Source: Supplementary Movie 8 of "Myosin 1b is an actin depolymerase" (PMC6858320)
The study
The authors use purified proteins and TIRF microscopy to test what the motor myosin 1b (Myo1b) does to single actin filaments, with the motor either fixed on glass or bound to a fluid supported lipid bilayer (SLB) that mimics the cell membrane.

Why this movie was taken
It is the SLB condition (about 8500 Myo1b per µm², 2 mM ATP). No cells are present. Grey signal is fluorescent actin; motors and lipids are not shown. Left ("Stab. Fil."): filaments stabilized with fluorescent phalloidin. Right ("Pol. Fil."): filaments with 0.6 µM G-actin, 10% labelled with Alexa594, free in solution. Wide-field views come first, then close-ups of single filaments; white arrows in the close-ups mark a filament's initial position. Printed numbers are seconds. The clock differs between panels (the last frame reads 240 left, 120 right) and may restart at the close-ups. The corresponding kymographs use 1 image per 10 s. Scale bar 5 µm; magnification changes between views.

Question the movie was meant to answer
How do the position and length of each kind of filament behave over time on membrane-bound Myo1b?

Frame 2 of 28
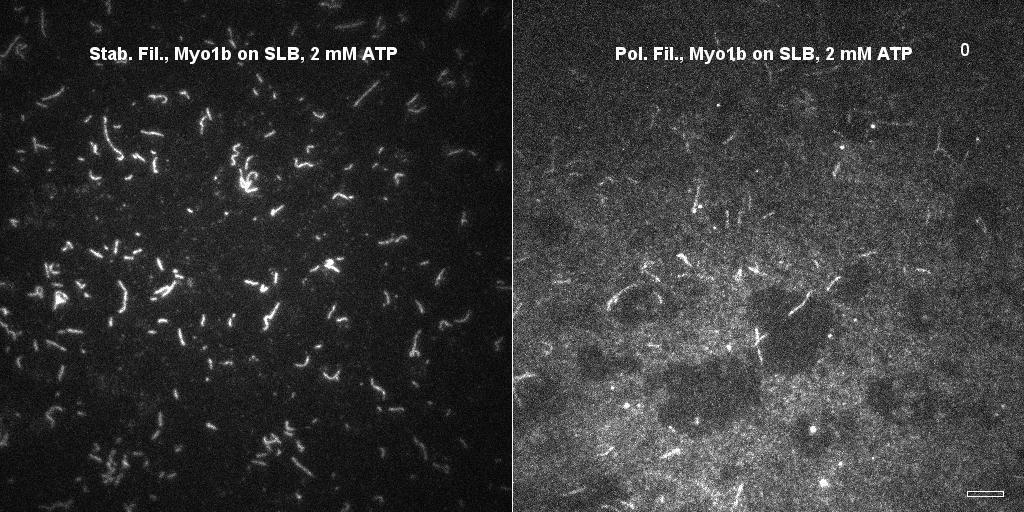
This is a reconstituted membrane-cortex interface, with actin filaments lying on a fluid bilayer crowded with Myo1b. Myo1b is a single-headed motor whose tail binds membrane phosphoinositides in cells. Known from other work, its head uses ATP to step toward the barbed end and holds actin longer under load. Surface-bound motors should therefore push a filament along with its pointed end leading, but here each motor's anchor can slip through the lipid, so part of each stroke may be lost. The experiment asks how much filament movement survives this, and whether the motors affect filament length. Phalloidin locks subunits in place, so stabilized filaments report mainly position. The polymerizing filaments can also exchange subunits: 0.6 µM G-actin exceeds the usual barbed-end critical concentration, so growth there is expected.

At time 0, both populations are already held near the membrane, within the thin TIRF layer. The stabilized filaments are mostly a few micrometres long, and many are hooked, wavy or clustered, suggesting attachment at several points, possibly with motor-driven buckling. The polymerizing filaments look sparser and fainter against a haze probably from free labelled monomer; its dark patches may reflect an uneven bilayer. One frame cannot show gliding or growth.

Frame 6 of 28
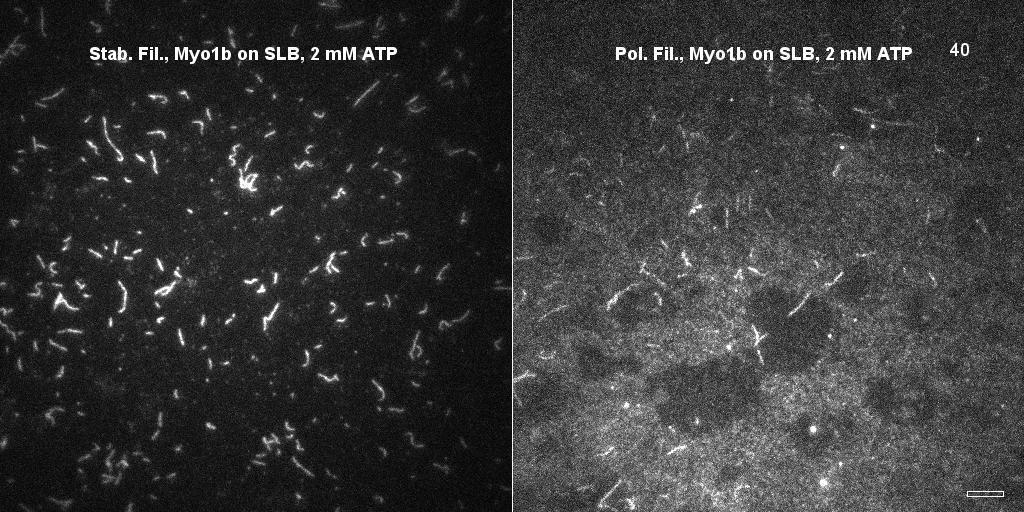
Membrane-bound Myo1b is already carrying some filaments while most stay held. After 40 s, taking the printed clock for both fields, about four in five stabilized filaments still cover their starting outlines. One exception uncoils from a compact cluster and pushes its leading end out by over a micrometre, so subunit locking does not prevent gliding.

Polymerizing filaments glide too. An isolated one about 2 µm long slides almost 2 µm along its own axis, near 45 nm/s, turning as it goes, and a dim filament slides out of a bright bundle. Myo1b on glass moves filaments at about 50 nm/s (PMC7522023), and the related Myo1c works nearly as fast on a fluid bilayer as when fixed (PMC4860596), so lipid anchors need not waste most of each stroke. Two filaments about 4 µm long appear between successive images; growth could not add that in 10 s, so they probably landed from solution. By contrast, the filament over the largest dark patches and the branched-looking one at a patch edge barely move, perhaps because the bilayer there is defective, although a short filament at another patch swings.

No length change is clear: the isolated glider stays near 2 µm, but free barbed-end growth would add only about 0.6 µm in this time.

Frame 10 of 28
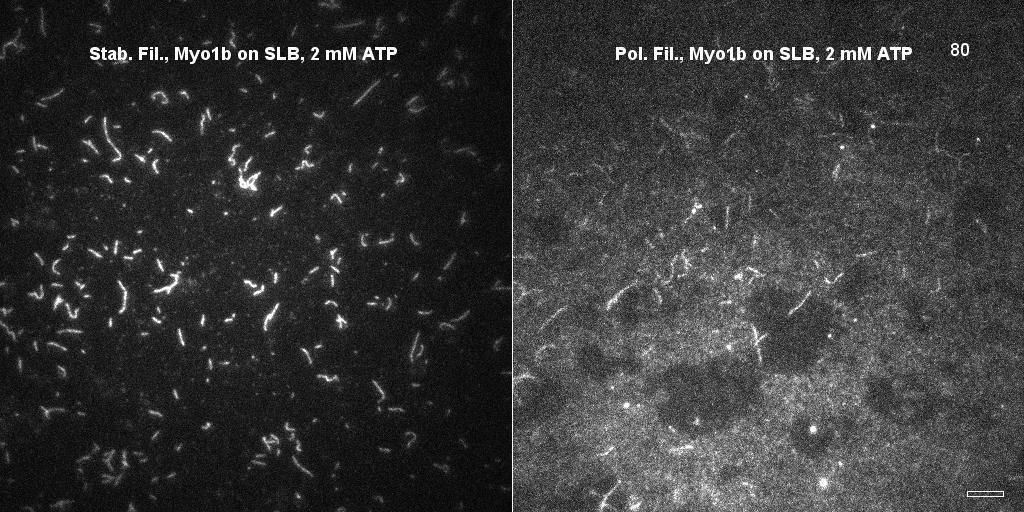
Membrane-bound Myo1b keeps filaments gliding from 40 to 80 s, along curved paths rather than straight runs. In the polymerizing population, a strand between the dark patches advances its leading end by a few micrometres, curving round toward the bright bundle until the two outline a loop, while its rear fades from where it lay. Motors pushing a flexible filament whose front is easily deflected would produce this; a pinned segment folding under the same push is also possible in such a crowded spot. The isolated glider slows, advancing little more than a micrometre, and bends sharply by 80 s, as if its front were briefly held. A short filament that lay still for 60 s turns and starts to slide, so attachment can change with time.

The branched-looking filament and the one inside a dark patch stay put, while another at a patch edge becomes hooked only in the last image, consistent with local membrane condition controlling mobility.

Stabilized filaments behave alike. The one leaving its cluster slides completely clear of it by 80 s and then curls, and another group splits into separate filaments, yet most of the population stays near its starting positions. Because strands overlap and fade, neither subunit loss nor net growth can be measured reliably here.

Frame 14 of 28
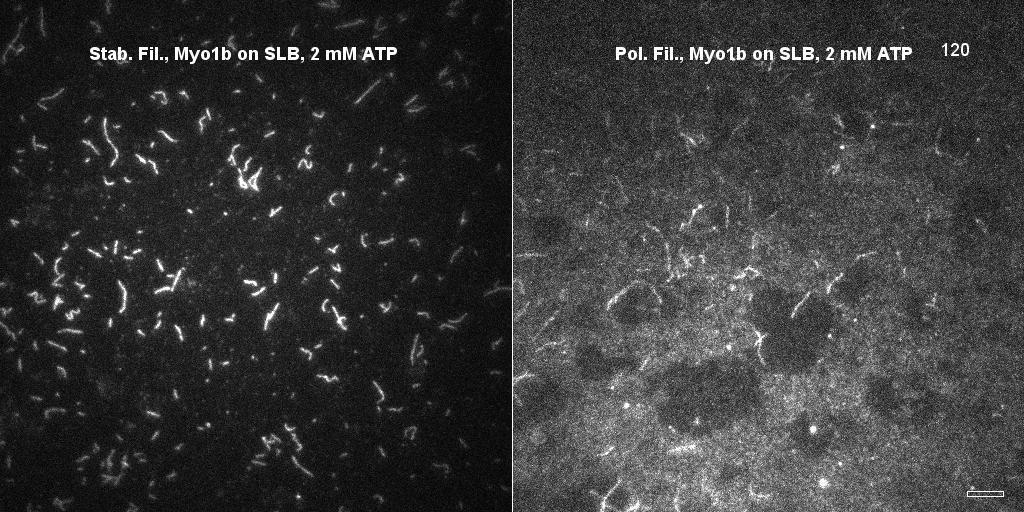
Gliding by membrane-bound Myo1b continues from 80 to 120 s beside filaments that only bend. The isolated polymerizing filament speeds up again, sliding about 2 µm in 40 s, close to the 50 nm/s reported for Myo1b on glass (PMC7522023), so some filaments receive nearly the full motor stroke despite the lipid anchors. A short filament glides about 1.6 µm toward a dark patch. The strand that had curved toward its neighbour straightens within 10 s and its front creeps on, so the loop was transient. The hook at a patch edge straightens, then bends the other way by 120 s; motor pushes, elastic recoil and thermal motion could all contribute.

The branched-looking filament holds its place while its arms flex about the junction, as if pinned near there. Another filament now forms an arch around a small dark patch with a short neighbour, yet neither clearly lengthens, so alignment explains it better than growth.

In the stabilized field, a filament about 3 µm long appears between two images, so it probably landed, and clusters loosen while most filaments keep their positions and lengths. In the polymerizing field, the isolated glider now measures about 2.5 µm, compared with about 2 µm at 80 s, but blur at its bent ends makes so small a gain uncertain. Any effect of Myo1b on subunit exchange remains unresolved.

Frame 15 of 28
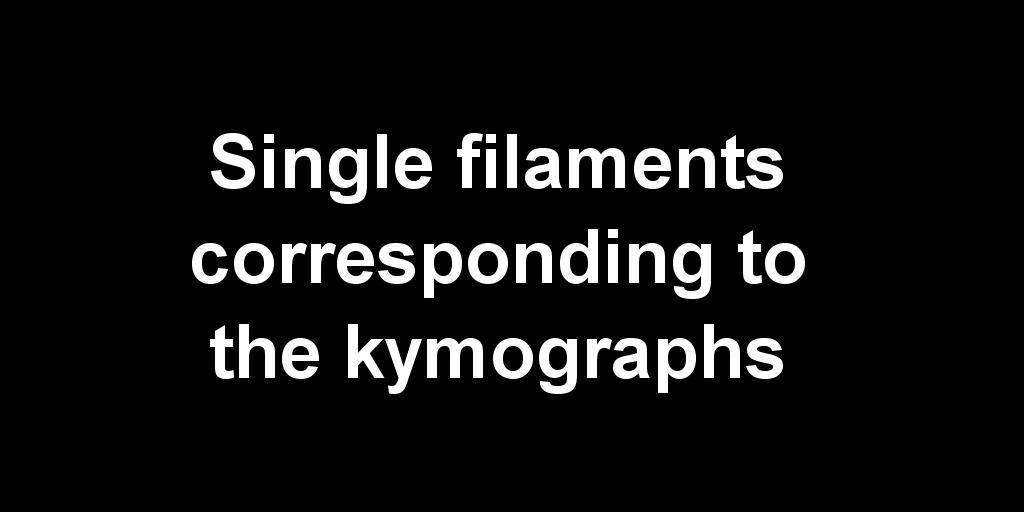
No filament is shown here: a title card introduces single filaments matched to the kymographs, so the actin-Myo1b system cannot be said to have changed. The wide views ended at 120 s with most filaments held at the membrane, bent or locally rearranged, and a minority gliding by micrometres, leaving subunit exchange unresolved.

Following isolated filaments can separate the two processes. If membrane-bound Myo1b transports a filament, both ends should shift together from the arrow at constant length. If subunits are gained or lost, the distance between the ends should change, with one end moving relative to the other. Phalloidin-stabilized filaments should report mostly transport. In polymerizing filaments, Myo1b could slow barbed-end growth or speed subunit loss, and gliding could hide either if only one end were followed. Bending or an end leaving the TIRF layer could still mimic shortening, and a few chosen filaments may not represent the whole population.

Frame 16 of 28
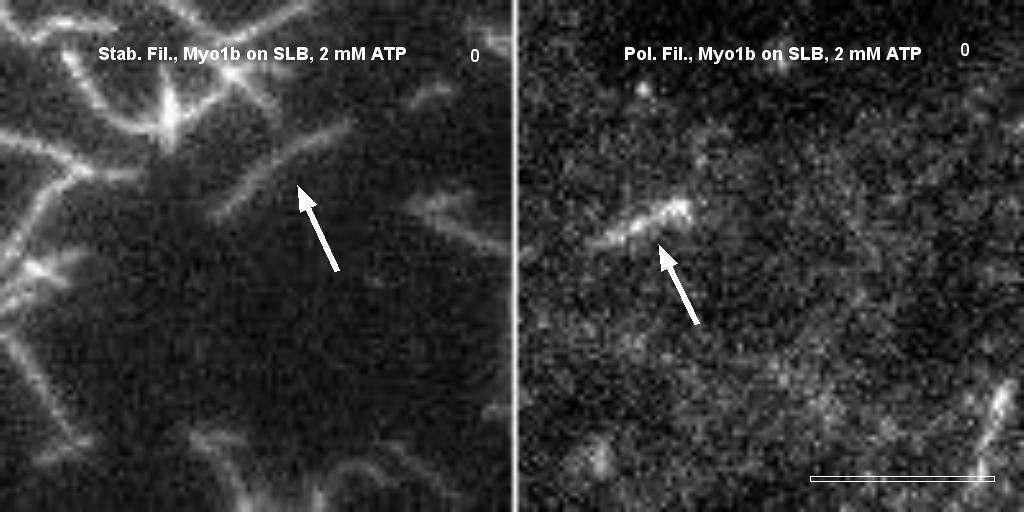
The clock restarts at 0 as two chosen filaments are magnified, each lying on the Myo1b-coated bilayer; neither movement nor subunit exchange can be judged from one image. The polymerizing field is the start of the wide-view recording enlarged, so it replays the same system rather than showing a later stage. The stabilized field matches no part of its wide view and is probably a separate recording. Its filament is gently curved and, if the scale bar applies to both panels, about 4.5 µm long. It lies clear of its neighbours and is dimmer than the overlapping strands nearby, so it is probably a single filament whose two ends can be followed.

The polymerizing filament is about 3 µm long, or roughly 1,100 subunits. Its uneven signal fits sparse labelling, with only one subunit in ten fluorescent. One end is brighter and slightly hooked, perhaps from a fold, a short overlap or closer contact with the membrane; brightness does not identify the barbed end. With free barbed-end growth at 0.6 µM G-actin, it should gain roughly 1.5–2 µm over 120 s; a filament without Myo1b in a companion movie gains about 1.9 µm in that time. Stalled growth or shortening should therefore be detectable.

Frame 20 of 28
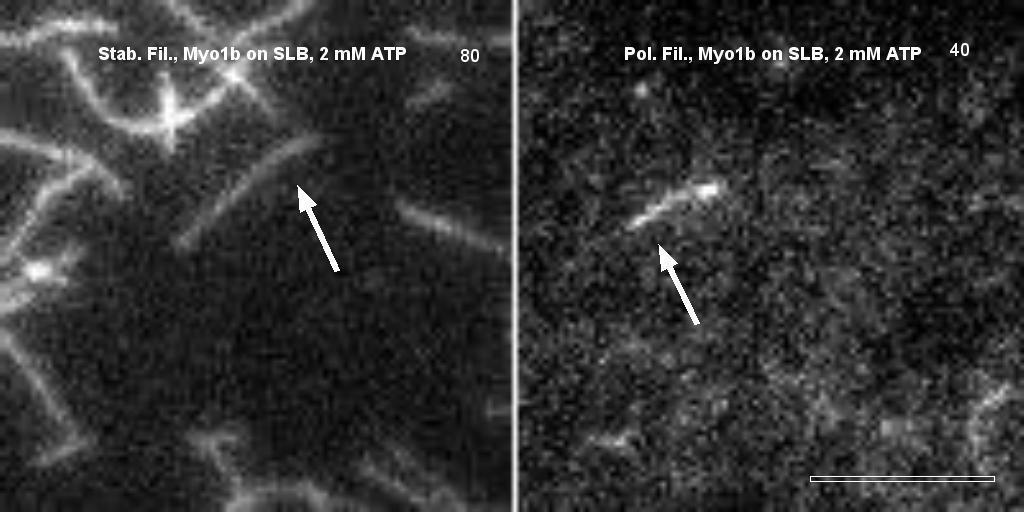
Both chosen filaments now show slow transport by Myo1b rather than clear length change. The stabilized filament slides about 1 µm along its own axis in 80 s, turning and bending as it goes. Its ends shift together and it stays about 4.5 µm long, as expected for phalloidin-locked subunits.

The polymerizing filament moves nearly 1 µm in only 40 s, with its bright end leading. Neither field drifts, so the filaments themselves move. Their net speeds, roughly 10–25 nm/s, fall below the roughly 50 nm/s known for Myo1b on glass (PMC7522023). Strokes partly lost through sliding anchors could explain this, but so could brief holds, since another polymerizing filament on this bilayer glides near 45 nm/s. In a companion movie, inactivated Myo1b on glass leaves filaments in place, so motor activity is a likelier driver than thermal motion alone.

The polymerizing filament stays near 2.7–2.9 µm, without the roughly 0.5–0.7 µm gain expected from free barbed-end growth. Its two ends advance by the same amount within error. If Myo1b drives the movement, the trailing end should be barbed, so Myo1b may be slowing addition or promoting loss there.

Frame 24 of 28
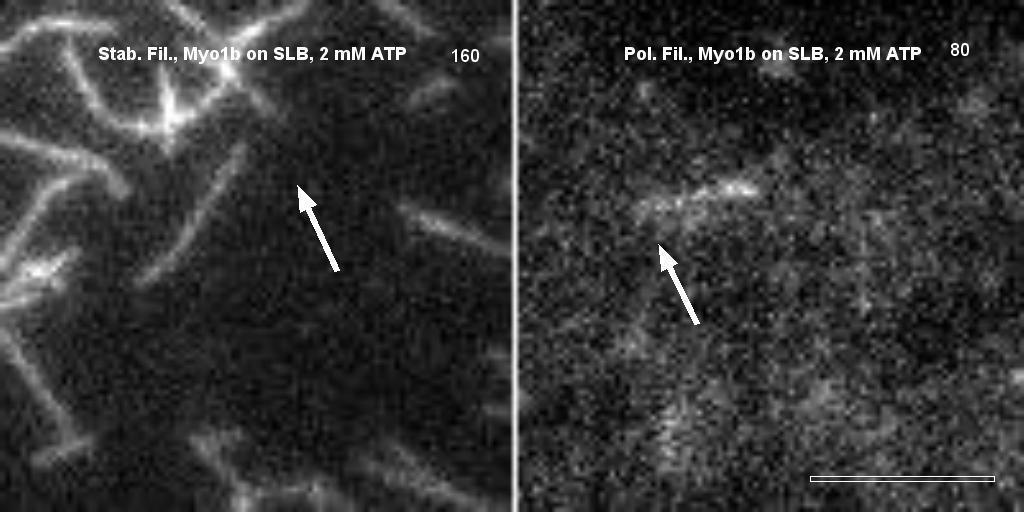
Membrane-bound Myo1b continues to carry both filaments, and the polymerizing one now begins to lengthen slightly. The stabilized filament advances about 1.5 µm along its axis over 80 s (near 18 nm/s). It bows into an arc from 80 to 120 s, then straightens by 140 s as its leading end swings sideways. A temporary hold at the front with motors still pushing behind could explain this; it stays near 4.5 µm while its neighbours hold position.

The polymerizing filament's leading end moves about 0.9 µm in 40 s, curling briefly at 60 s. Its trailing end makes little further progress along the path, so the span grows from about 2.8 to 3.3 µm, as if subunits were being added behind while the filament slides forward. The trailing half becomes dim and diffuse, and at 70 s its end nearly disappears before returning, so the gain is uncertain by a few tenths of a micrometre. In this interval the growth could approach the free rate, yet the total gain since the start, about 0.5 µm, still falls short of the 1–1.3 µm that free barbed-end growth should have given. Net growth therefore looks slowed overall rather than reversed. The dimming could reflect bleaching, lifting from the membrane or sparse label in newly added actin.

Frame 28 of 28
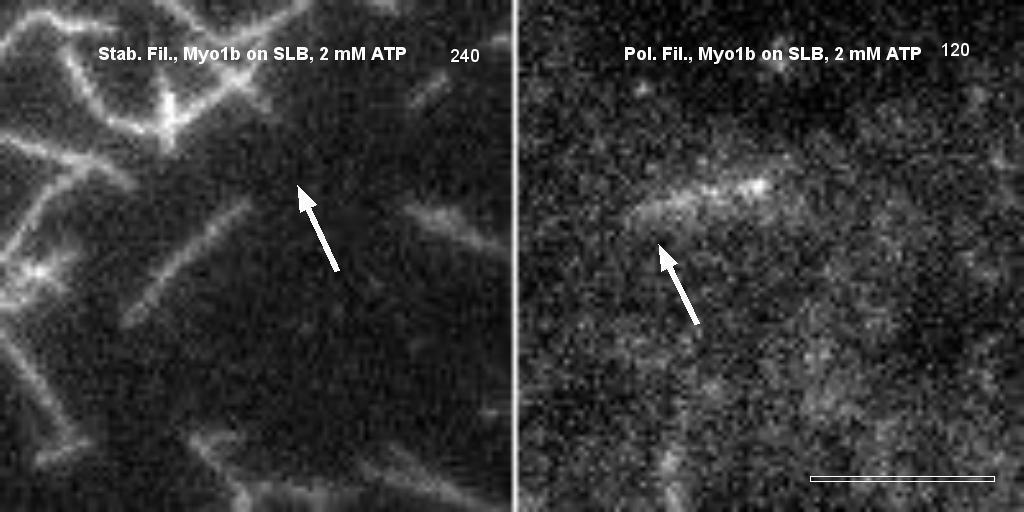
Membrane-bound Myo1b keeps carrying the stabilized filament, while the polymerizing one slows and gains little more length. The stabilized filament slides about 1.1 µm in 80 s (near 13 nm/s). Its trailing end advances, whereas its front turns and stalls, and it bends at 180 and 220 s but straightens between; it stays near 4.5 µm, so transport alone does not shorten phalloidin-locked actin.

The polymerizing filament's leading end advances only about 0.3 µm in 40 s, and its faint trailing end hardly moves. It now spans roughly 3.4–3.6 µm, a gain of about 0.5–0.8 µm since the start. That compares with 1.5–2 µm expected from free barbed-end growth and about 1.9 µm for a filament without Myo1b in a companion movie. Slowed net assembly, probably at a trailing barbed end, fits best. Myo1b could hinder addition or speed loss there, but the dim end, a single filament and the lack of a motor-free bilayer leave this unproven.

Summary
Myo1b motors anchored in a fluid bilayer use ATP to push actin filaments. In the wide views (0–120 s), most filaments in both populations stayed near their starting places, bending and regrouping, while a minority glided by micrometres. One isolated polymerizing filament slid about 5 µm in 120 s (near 45 nm/s), close to the roughly 50 nm/s reported for Myo1b on glass (PMC7522023). One stabilized filament uncoiled and slid clear of its cluster. A polymerizing strand curved toward a neighbour by 80 s and straightened soon afterward. A few filaments appeared at full length, probably by landing.

The close-ups revealed slower transport. The stabilized filament slid about 3.5 µm along its axis in 240 s (near 15 nm/s). It bowed and straightened repeatedly but stayed near 4.5 µm, as expected for phalloidin-locked subunits. The polymerizing close-up magnifies the same 120 s as the wide view. Its filament's bright leading end advanced roughly 2 µm. Its trailing end moved forward until about 40 s, then hardly at all. The filament lengthened from about 3 to 3.4–3.6 µm, apparently by adding subunits behind while sliding forward.

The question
The movie answers partly. For stabilized filaments the close-up answer is clear: the position shifts slowly and the length holds (frames 16–28). In the wide view about half still covered their starting outlines at the end and about one in eight had left them (frames 2–14). That is less movement than on glass-anchored Myo1b in a companion movie, and more than without Myo1b, where all stayed. The wide stabilized panel carries no clock of its own, so its speeds are less certain.

Polymerizing filaments also move, but their length is less certain. The magnified one gains about 0.5–0.8 µm in 120 s, against 1.5–2 µm estimated for free barbed-end growth and about 1.9 µm measured on a filament without Myo1b in a companion movie. Little is gained in the first 40 s (frames 16–20); most comes between 40 and 80 s (frames 20–24), when growth could approach the free rate. Reduced net assembly is therefore suggested, not shown. With one filament, a dim end and no motor-free bilayer, a Myo1b effect on subunit exchange remains unproven.

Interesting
1. The polymerizing filament's bright spot travels with its leading end while faint actin extends behind. If it is one fixed mark on the lattice, the filament slides and grows at its rear, placing the barbed end there, as expected for Myo1b. Moderately sure; bleaching or lifting could alter the faint end. Two-colour filaments with marked ends would test it.

2. Filaments over or beside the largest dark patches mostly hold position, although the branched-looking one flexes its arms and a short one at another patch swings (frames 2 to 14). Defective bilayer could pin them. Low to moderate confidence, because the lipid is unseen. Imaging labelled lipid and Myo1b, with photobleaching recovery, would test whether fluidity controls mobility.

3. On one bilayer, some filaments glide at nearly the speed known on glass while many hardly move (frames 2–14). Lipid slip alone would slow all alike, and the related Myo1c moves filaments nearly as fast on fluid bilayers as when fixed (PMC4860596). Local pinning, contacts or opposing polarities may therefore hold filaments back; the isolated stabilized filament slides while its overlapping neighbours stay put (frames 20 and 28). Moderate confidence for the mixed speeds, low for the cause. Comparing speeds across filament densities, with polarity marked and ATP removed, would separate these causes.

